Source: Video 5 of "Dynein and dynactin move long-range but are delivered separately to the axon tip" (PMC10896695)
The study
The authors turn human stem cells into excitatory cortical neurons (iNeurons) by inducible NGN2, tag dynein components at their own genes, and image them live at close to single-molecule level to ask how the dynein machinery behaves along the axon.

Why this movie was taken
It is the LIS1 recording in a set comparing dynein, dynactin, LIS1 and NDEL1. LIS1 (gene PAFAH1B1), a regulator involved in starting dynein transport, carries a HaloTag (heterozygous knock-in, human embryonic stem cells). Neurons, 21-23 days after induction, grow in a microfluidic device that isolates axon ends from cell bodies. HaloTag dye (JFX 554, 200 nM; shown in orange) is added only on the axonal side; imaging is at the somatodendritic side, the retrograde assay. Single panel, HILO illumination, 2 frames per second (241 frames, about 2 min). Scale bar 10 µm. The caption does not say which side of the frame faces the cell bodies.

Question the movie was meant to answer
Is labelled LIS1 detected in this part of the axon, and if so, how does it behave over time?

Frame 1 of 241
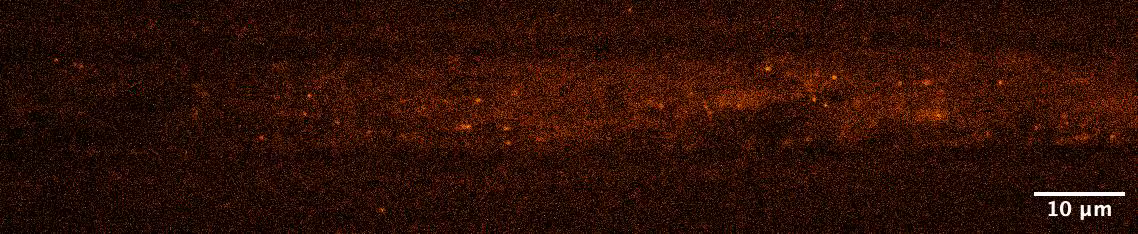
The axons here run through a microfluidic channel toward their cell bodies, and their microtubules point plus-ends toward the distal tip, so dynein, a minus-end motor, carries cargo back to the soma. Dynein alone tends to fold into an inactive form. In reconstituted systems LIS1 favours the open form and helps dynein assemble with dynactin and a cargo adaptor; whether LIS1 then stays aboard over long distances is less settled. This experiment tests that: dye reaches HaloTag-LIS1 only at the axon ends, so labelled LIS1 found here should have travelled from them, unless some dye leaked through or labelled other material.

At the start, this stretch holds a few tens of faint, near-diffraction-limited puncta, mostly within a hazy band about 10 µm wide that probably contains several bundled axons. The brighter puncta could be LIS1 on dynein complexes or cargo, perhaps several copies together; because the knock-in is heterozygous, untagged LIS1 goes unseen. The haze may combine soluble LIS1, out-of-focus axons, autofluorescence and residual dye. A few spots outside the band warn that not every punctum is axonal LIS1. One frame cannot separate transported from stationary molecules; sustained, one-way displacement along the axons would be the evidence for dynein-driven transport.

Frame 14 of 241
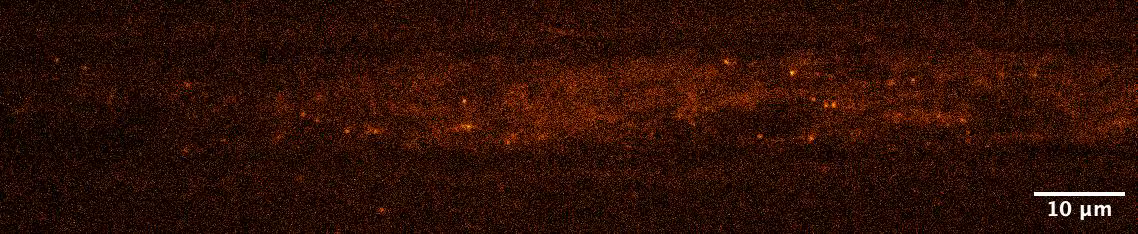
Some LIS1 is travelling along these axons, probably aboard active dynein-dynactin complexes. Over 6.5 s, one bright punctum at the edge of the bundle advances in small, regular steps, about 4.5 µm in all (roughly 0.7 µm/s). Another covers about 7 to 10 µm toward the same end of the channel, at about 1.3 to 1.5 µm/s. Diffusion would not give such persistent one-way runs, and these speeds are in the range known for dynein. Since the dye was given at the axon ends, this direction is most likely retrograde, which would place the cell bodies ahead of these puncta. The difference in speed may reflect different cargoes or motor numbers.

Within these runs LIS1 stays with the moving complex for micrometres, which argues against its always leaving once transport starts. Not all signal moves: a bright patch inside the bundle stays put and could be paused or anchored LIS1, while the fixed spots outside it are probably non-axonal.

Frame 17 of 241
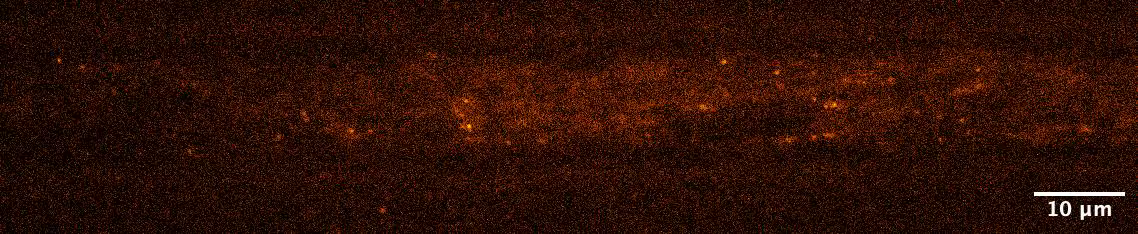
Retrograde LIS1 transport continues, and the puncta sharing this bundle are moving quite differently. Over 1.5 s one small punctum keeps a straight track and covers about 2.3 µm, near 1.6 µm/s, with similar displacement in each frame. A brighter one moves the same way about 1.7 µm, but unevenly, nearly stalling midway before taking a larger step. It is also dimmer by the end, which could mean lost LIS1 copies, bleaching or a change in focus. Uneven progress is typical of dynein cargo in a crowded axon, where obstacles or opposing kinesins may interrupt a run.

Other LIS1 stays nearly fixed beside these movers, including a close pair, the bright patch and a spot along the bundle's edge, so the moving puncta are not explained by stage drift. One faint spot shifts about 1 µm the opposite way over 1 s, too briefly to call anterograde transport. Blurred patches that come and go may be freely diffusing LIS1, though noise limits that reading.

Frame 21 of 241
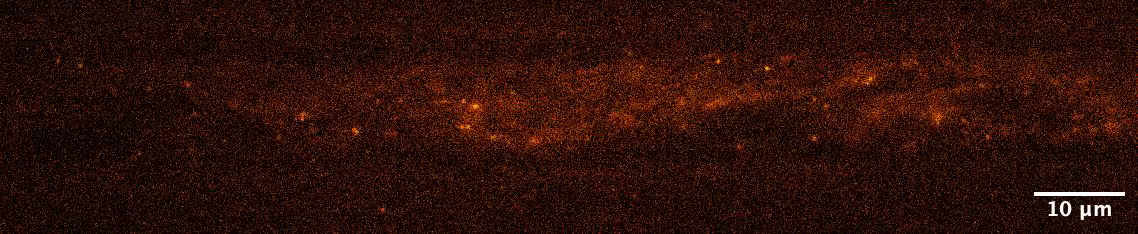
LIS1 transport on this bundle is intermittent, with puncta starting and stopping independently. Two bright puncta along one edge barely move for the first 0.5 to 1 s, then advance in the presumed retrograde direction by about 0.7 and 1.1 µm, both near 0.7 µm/s. Fixed spots elsewhere rule out stage drift, although two neighbours starting almost together could also reflect a local axon shift. Farther behind them, one punctum covers about 2 µm in the first second, and the signal there then nearly halts as a broader, elongated patch. It had been closing on a slower LIS1 punctum on the same line, and two spots under 2 µm apart show just before the patch forms, so two overlapping cargoes explain it at least as well as one stalled cargo.

A weaker spot in the bundle shifts about 1.2 µm the opposite way before fading into haze, which is suggestive of reversal or kinesin-driven movement but too short to establish it. The brightest part of a formerly bright cluster is lost within one frame, through departure, bleaching or defocus.

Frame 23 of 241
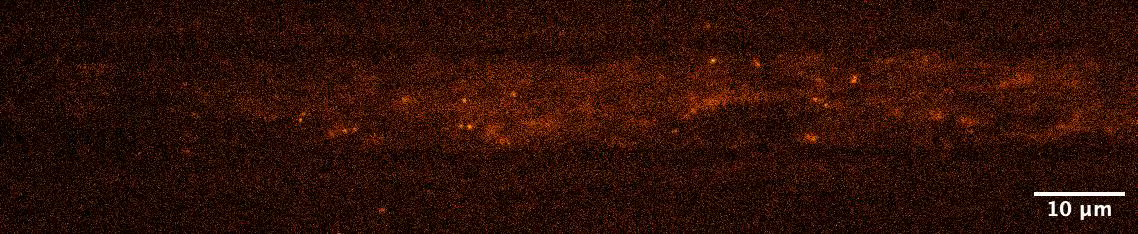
LIS1 transport continues out of the elongated patch. A compact spot leaves it in the presumed retrograde direction, covering about 1.8 µm in 1 s, most of it in the first half-second. If the patch was one cargo, the stall was brief and LIS1 stayed with it, which favours a passing obstacle or motor opposition over permanent release from the track. If it was two overlapping cargoes, one has simply moved on. The two edge puncta ahead also continue, at about 0.6 and 1.1 µm/s, so their earlier start became a sustained run; their unequal displacements make a shared axon shift less likely.

The close pair in the bundle and the spot outside it remain fixed, again excluding stage drift. At the end of the bundle behind the movers, broad patches and streaks change shape between frames without a traceable path. They may be soluble or weakly bound LIS1 diffusing fast enough to blur along the axons, but noise and defocus could look similar.

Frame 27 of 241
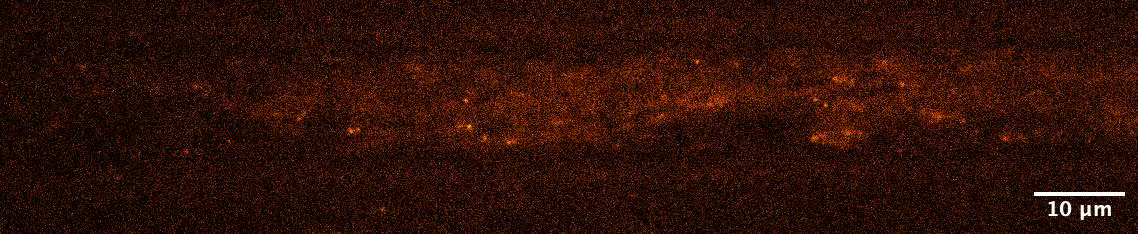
LIS1 keeps moving retrogradely on the edge axon, while most other labelled LIS1 holds position. The leading edge punctum advances in every frame, about 1.7 µm in 2 s (0.8 µm/s), a steady run that fits processive dynein with LIS1 still aboard. Its follower is faster, covering about 1 µm in the first second and about 1.3 µm in the next. It turns faint over that second but can still be traced on the same line, so dimming here does not mean that the complex stopped or let go of LIS1; focus, or a brief dark state of the few dyes aboard, would explain it. The gap between the two shrinks from about 4.8 to 4.2 µm, so each is moved by its own motors and not by a shift of the whole axon.

The punctum that had left the elongated patch is lost: a dim smear ahead of it half a second later may be the same object, but it cannot be followed further. The close pair and the off-bundle spot stay fixed. Behind the movers, some hazy patches brighten or spread without advancing, perhaps LIS1 held locally or diffusing within a confined stretch.

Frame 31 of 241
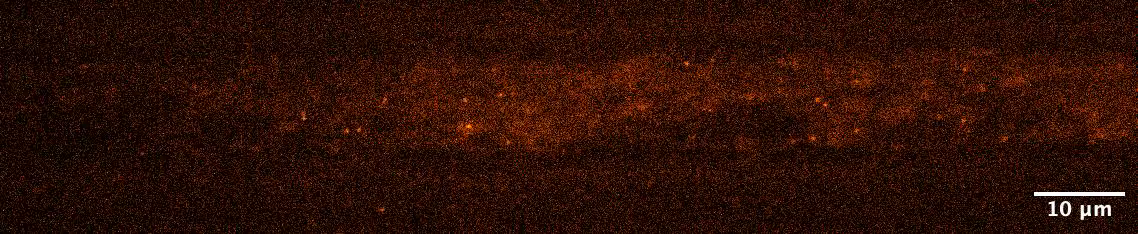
LIS1 transport along the edge axon continues, with the two puncta moving retrogradely at clearly different speeds. The leader makes small, even steps, about 1.2 µm in 2 s (0.6 µm/s, slower than its recent 0.8). The follower brightens again within 0.5 s on the line it was already taking, then covers about 2 µm over 1.5 s (1.4 µm/s). Its fading was therefore reversible, and LIS1 was aboard throughout. Their gap narrows from about 4 to 3 µm, as expected if each cargo has its own motors. The follower dims again as it runs, through focus, bleaching or loss of LIS1 copies.

Elsewhere LIS1 mostly stays put, including the close pair and several spots farther along the bundle toward the presumed soma, perhaps paused or anchored complexes. An elongated patch near the close pair resolves into two spots, then one, and is gone within 2 s without a traceable departure, so release, bleaching and defocus all remain possible.

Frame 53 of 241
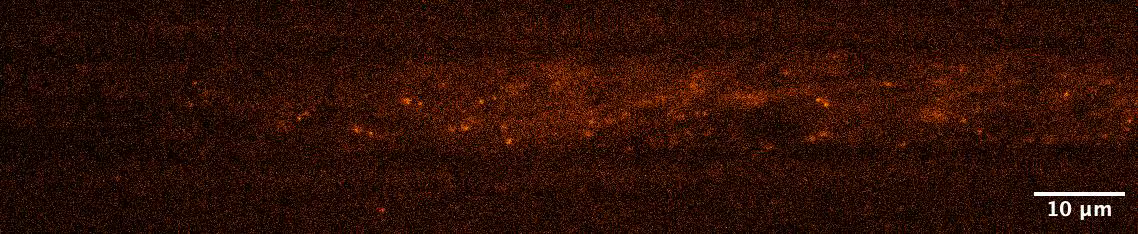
Dynein carries LIS1 without a stop along the edge axon. The faster follower reaches the leader after about 3 s, the two overlap for 2 s, then two puncta separate again and run about 3 µm apart at 1.8 to 2.1 µm/s, before closing up at the end. Which one leads after the overlap cannot be told, so they probably passed or overlapped without staying joined. Together the pair advances about 14 µm toward the presumed soma in 11 s.

Fresh LIS1 also enters from the presumed distal side. One punctum appears at that margin about 7.5 s into the interval, then advances about 6.5 µm in 3.5 s (1.9 µm/s), slowing as it goes, while another close by soon stalls.

In the last 1.5 s a punctum near the opposite edge covers about 7 µm the other way, near 4.5 µm/s. That would be anterograde and is fast for a kinesin, but it is brief.

The close pair stays fixed. The off-bundle spot dims and returns without moving. Nearer the soma, another pair ends about 1 µm farther distal with similar spacing, perhaps a slow local shift.

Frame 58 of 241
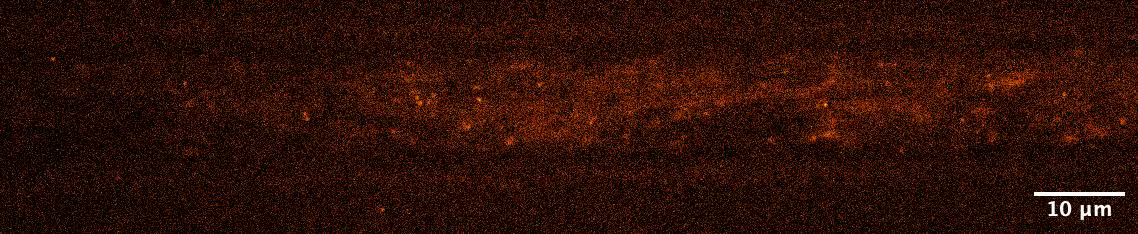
LIS1 moves both ways in this bundle. Retrogradely, a punctum on the edge axon covers about 5 µm in 2.5 s (2 µm/s), and another about 2 µm to the side, probably in a different axon, covers about 3 µm (1.2 µm/s) along a straight track.

Away from the presumed soma, the fast punctum near the opposite edge continues, about 10 µm in 2.5 s with a spot on its line in every frame (4 µm/s). This sustained run makes anterograde LIS1 credible. A kinesin is the likely motor, faster than the 1 µm/s of dynein carried by kinesin-1 in other axons [PMC4893161]. Either LIS1 labelled at the tips turned round before this point, or leaked dye labelled outbound LIS1. More slowly, one member of the somaward pair shifts about 2.5 µm distally over 2.5 s while its partner barely moves.

The fresh distal arrival has nearly stopped: its punctum stays within 0.5 µm, disappears for one frame and returns, so its signal loss need not mean release. One of a close, fixed pair disappears abruptly, so bleaching, defocus and unbinding remain possible.

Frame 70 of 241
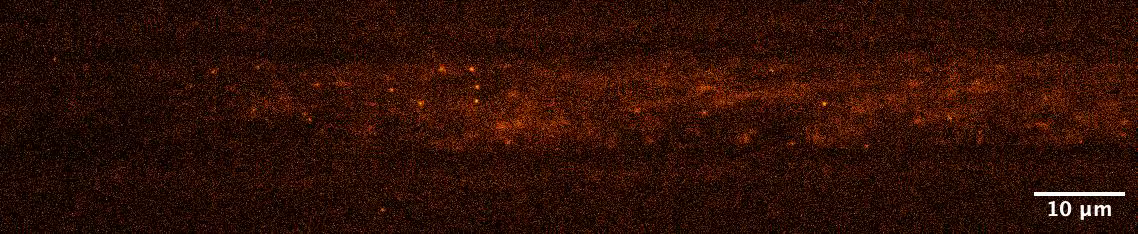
Dynein moves several LIS1 puncta toward the presumed soma. On the edge axon two puncta separate again: the leader covers about 8 µm in 6 s (1.3 µm/s), while the follower waits about 2 s before running at the same pace, and ends nearly 3 µm behind. About 2 µm to the side, another covers about 7 µm (1.2 µm/s) in even steps past LIS1 that does not move.

Held LIS1 can also be launched. The bright patch that had kept its place deep in the bundle since the start sends out a punctum, which runs about 3 µm at 1 µm/s. In the distal part, a held spot edges somaward by about 1 µm and a second punctum emerges just ahead of it, covering over 2 µm in the last second. The distal arrival creeps about 1.5 µm.

The fast anterograde punctum near the opposite edge goes on for about 12 µm, slows from about 3.5 to 1 µm/s, then stops and stays. Kinesin can therefore deliver LIS1 to a site where it is held, if the inferred direction is right.

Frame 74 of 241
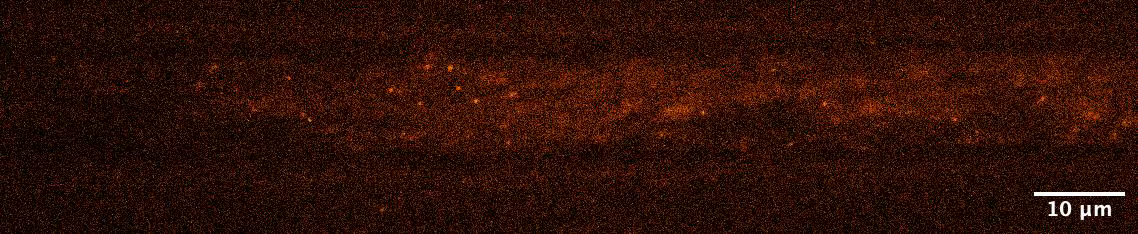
Dynein keeps the loose group of LIS1 puncta moving toward the presumed soma, each at its own pace. On the edge axon the leader advances about 1.6 µm in 2 s (0.8 µm/s) and the follower about 2.2 µm (1.1 µm/s), so their gap closes from about 3.1 to 2.5 µm. The neighbour to the side covers about 2.3 µm (1.2 µm/s). The spot beside it does not move, nor do two others just ahead, so the axon carries moving and held LIS1 within a few micrometres of each other.

Farther toward the soma, a punctum covers about 4.7 µm in steady steps (2.4 µm/s), passing close to one that stays put. Near these, another sat nearly still for 1 s and then starts to run, about 0.9 µm in one half-second and then 1.8 µm. With a fast run beside it, that jump is believable; if it is one object, LIS1 was already aboard when the cargo was released or motor opposition eased.

Several distal spots hold position, and no reverse run appears.

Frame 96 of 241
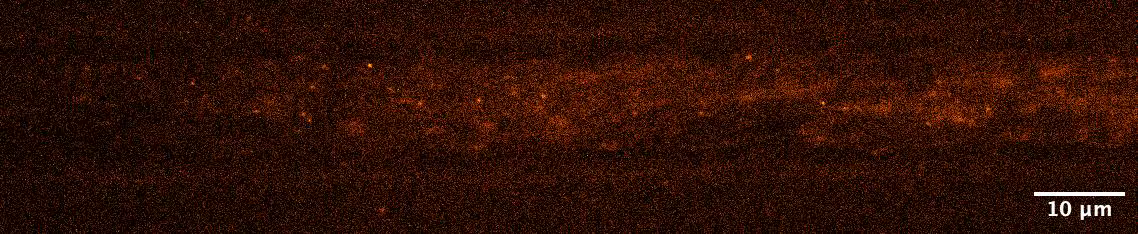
Dynein carries LIS1 along several tracks at once. On the edge axon the leader advances steadily, about 11 µm in 11 s (1 µm/s). The follower nearly stops for about 4 s, then restarts near 2 µm/s with LIS1 still visible, which suggests a temporary obstacle or motor opposition; their gap opens to over 7 µm before narrowing. To the side, the neighbour runs about 16 µm (1.4 µm/s), faint for part of the way. Farther toward the soma, the punctum that had just started covers about 16 µm in 8 s, unevenly, then halts and stays.

The distal arrival that had almost stopped runs again, about 9 µm in 9 s, before slowing. It had kept visible LIS1 through more than 10 s of near-standstill, so a paused complex need not lose it.

In the last 2 s another LIS1 punctum, in the distal half, heads away from the presumed soma, about 7 µm at 3.4 µm/s, probably on a kinesin. Several spots stay fixed throughout, probably as anchored LIS1 if axonal. Distal haze flickers without a traceable path.

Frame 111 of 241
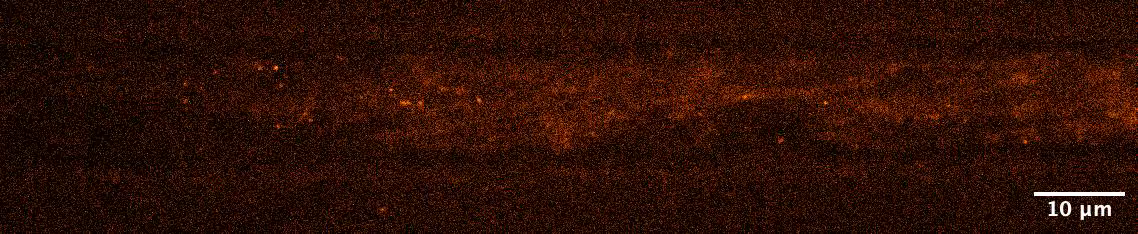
Dynein is carrying the bright follower on the edge axon without a visible stop, about 10 µm toward the presumed soma in 7.5 s (1.3 µm/s on average). It stays compact and bright, so LIS1 evidently remains with this complex well after its earlier stall, although exchange of LIS1 copies would be invisible. The dimmer leader covers about 7 µm, and their gap shrinks from about 4.5 to 2 µm. To the side, the neighbour slows to about 0.5 µm/s.

The punctum heading away from the presumed soma continues, about 17 µm in 5 s (3.5 µm/s) past LIS1 spots that do not move, and is lost toward the distal margin. With the previous interval it has covered over 20 µm in one direction, which diffusion or drift cannot explain. LIS1 therefore also travels anterogradely, probably on a kinesin, unless leaked dye labelled outbound LIS1.

On the opposite edge near the distal margin, a bright punctum appears abruptly about 5.5 s in and holds its place. No approach is seen, so it may have come into focus or docked between frames.

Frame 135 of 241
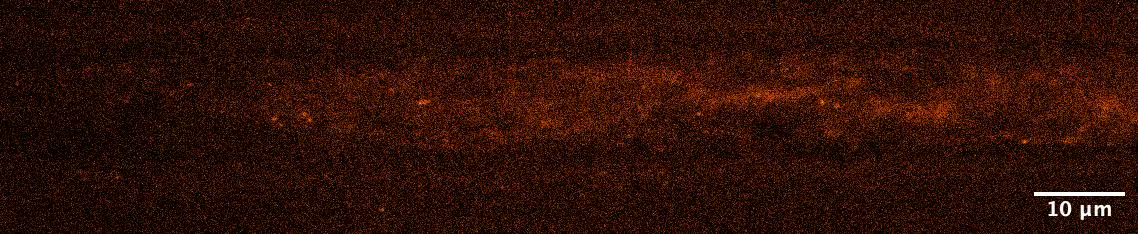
Dynein carries LIS1 along the edge axon for another long run. Over the first 3 s the bright follower closes on the dim leader until they form one signal, and only one punctum can be traced after that. It advances about 16 µm toward the presumed soma in 12 s, near 1.5 µm/s until the last 2 s, when it slows to about 0.6 µm/s and dims. If this is the same follower, LIS1 has now stayed with a moving complex for roughly 26 µm since frame 96, although the overlap leaves some doubt about which one continued.

A second cargo follows the same edge from the presumed distal side. After sitting almost still at first, its punctum covers about 15 µm in the last 9 s (1.6 µm/s), with brief pauses. LIS1 is thus being fed along this edge repeatedly.

The neighbour to the side creeps to a stop and stays, so a run here can end in arrest with LIS1 retained. The spot that appeared on the opposite edge keeps its place for all 12 s, as does LIS1 held deeper in the bundle and in several somaward spots, perhaps anchored.

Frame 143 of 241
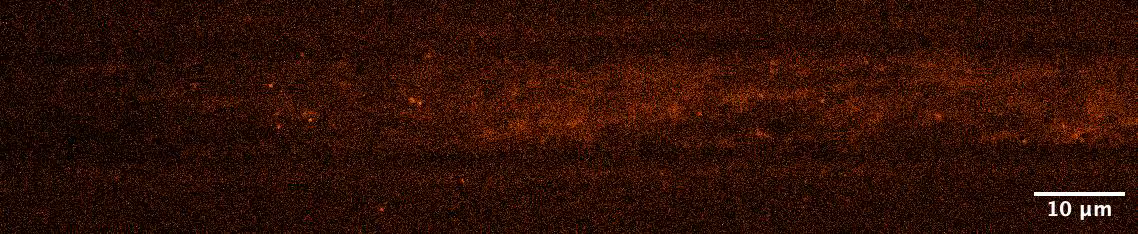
Dynein still carries LIS1 along the edge axon, now at two points and two paces. The punctum that made the long run creeps on toward the presumed soma, about 1.6 µm in 4 s (0.4 µm/s), faint but advancing. Far behind it, the second cargo covers about 4.5 µm (1.1 µm/s), and a third punctum ahead of that one moves about 2.5 µm before stopping beside a held spot. Their unequal speeds fit separate motors meeting separate obstacles.

The held LIS1 persists. Spots in the somaward cluster, mid-bundle and on the distal edge keep their positions as their brightness fluctuates, and one somaward spot sharpens in place, so brightening here need not mean arrival. A nearby elongated signal ends as two spots about 1 µm apart, perhaps a small separation of held complexes.

In the distal haze, a streak roughly 5 µm long along the axon shows in one view and is gone 0.5 s later. At most of the speeds measured here, dynein would smear a punctum by only about 1 µm per frame, so fast-diffusing soluble LIS1 is a better guess, though a focus change remains possible.

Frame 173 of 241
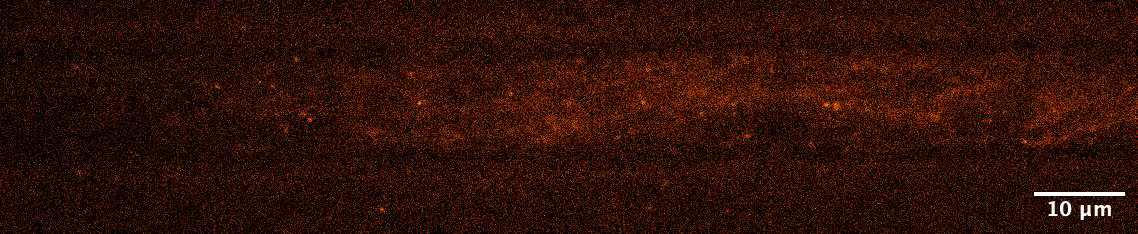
LIS1 transport is busy along this edge of the bundle. The punctum of the long edge run covers its last 4 µm toward the presumed soma in about 6 s, then parks near the somaward margin and stays, so the cargo arrives there and is arrested with LIS1 aboard. The second cargo slows to about 0.7 µm/s and is lost after about 8 s. The third, which had stopped beside a held spot, leaves it and covers about 13 µm with a pause of several seconds.

The fastest run so far crosses behind them: one punctum covers about 27 µm in 8.5 s at a nearly constant 3.2 µm/s. That is high for dynein, so several motors may share the load, and LIS1 on board does not hold it back. Near the opposite edge, another begins to run at about 1.1 µm/s in the last 3 s.

Held LIS1 persists mid-bundle and at the distal edge. One member of the mid-bundle pair is lost within the first 2.5 s while its partner stays, consistent with separate bleaching or release. A long-held distal spot gains a neighbour about 1 µm away.

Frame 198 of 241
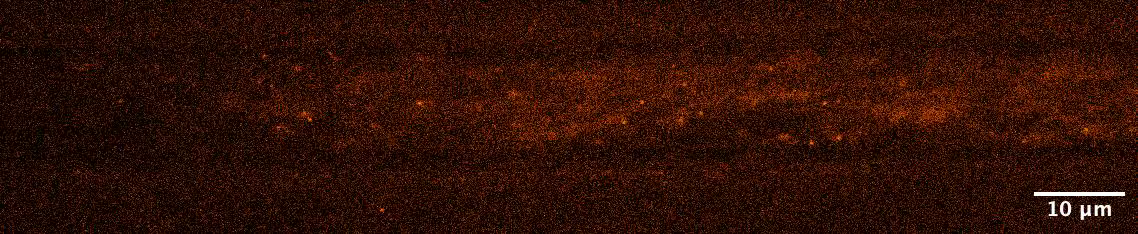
Dynein moves LIS1 along both edges of the bundle. On the edge that carried the long runs, the cargo that had left its held spot covers about 17 µm more toward the presumed soma in 12.5 s (1.3 µm/s on average, with slower and faster stretches). Near the opposite edge, another covers about 7 µm in the first 7 s at a steady 1 µm/s, then is lost. Their separate paths and paces fit independent motors.

Most visible LIS1 stays held, including the punctum that parked near the somaward margin. The neighbour of the long-held distal spot wanders back and forth by up to about 1 µm for roughly 10 s, as if tethered or pulled by opposed motors, then moves back against that spot and is no longer resolved. The long-held spot stays exactly in place, so loss of focus does not explain this; the neighbour may have bleached, left or docked there. By the end, two spots on the distal edge hold position for 2 s, perhaps paused cargo.

Distal patches again form and vanish without a path, so soluble LIS1 and defocused cargo remain possible.

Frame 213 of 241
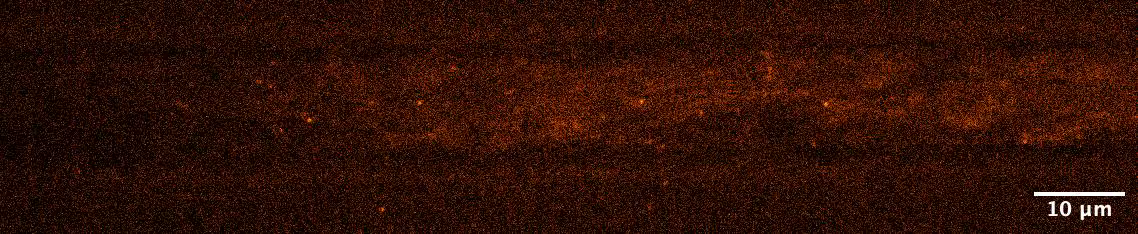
Dynein transport of LIS1 slows but does not stop. On the edge axon, the punctum of the previous run covers about 4 µm toward the presumed soma in 4 s, then nearly halts for 2 s before edging on. Deeper in the distal half, another appears about 2.5 s in and covers about 3.7 µm in 5 s (0.75 µm/s), faint but on a straight track toward a fixed spot ahead.

Held LIS1 otherwise dominates. Three separate spots along the bundle, one in the somaward half, one mid-bundle and one farther distal, keep their positions in every view. LIS1 therefore lingers at these sites for seconds, probably as paused or anchored complexes. The off-bundle spot is just as fixed, however, so immobility alone cannot prove axonal anchoring.

The two distal-edge spots that I called perhaps paused cargo no longer persist as a pair after the first 2.5 s, through departure, bleaching or defocus. Another distal-edge spot, nearer the margin, stays put. Between them, the haze reshapes without a consistent direction and adds no evidence of transport.

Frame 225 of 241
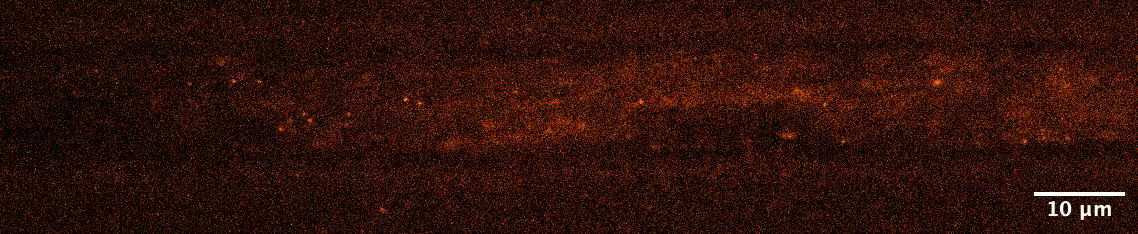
Held LIS1 starts to move again. The punctum that had crept to a stop in the somaward half, and then sat still for over 45 s, resumes toward the presumed soma and covers about 4 µm in 5 s (0.8 µm/s). LIS1 was visible throughout, so a complex can stay arrested this long and still run. The faint distal punctum continues its approach, about 4.8 µm in 4 s (1.2 µm/s), then can no longer be separated from the fixed spot it reaches. A bright distal arrival advances nearly 2 µm in the last second, within the range of earlier dynein runs.

On one edge, a spot that had stayed roughly in place moves distally about 3 µm over the last 3 s, near 1 µm/s, while fixed spots around it hold still. It is patchy, but the speed fits kinesin carrying LIS1 outward, with or without its dynein as passenger, although leaked dye could label outbound LIS1 too.

The mid-bundle spot gains a companion about 1.5 µm away that stays 4 s or more, probably captured or paused LIS1. The off-bundle spot remains fixed, so drift explains none of this.

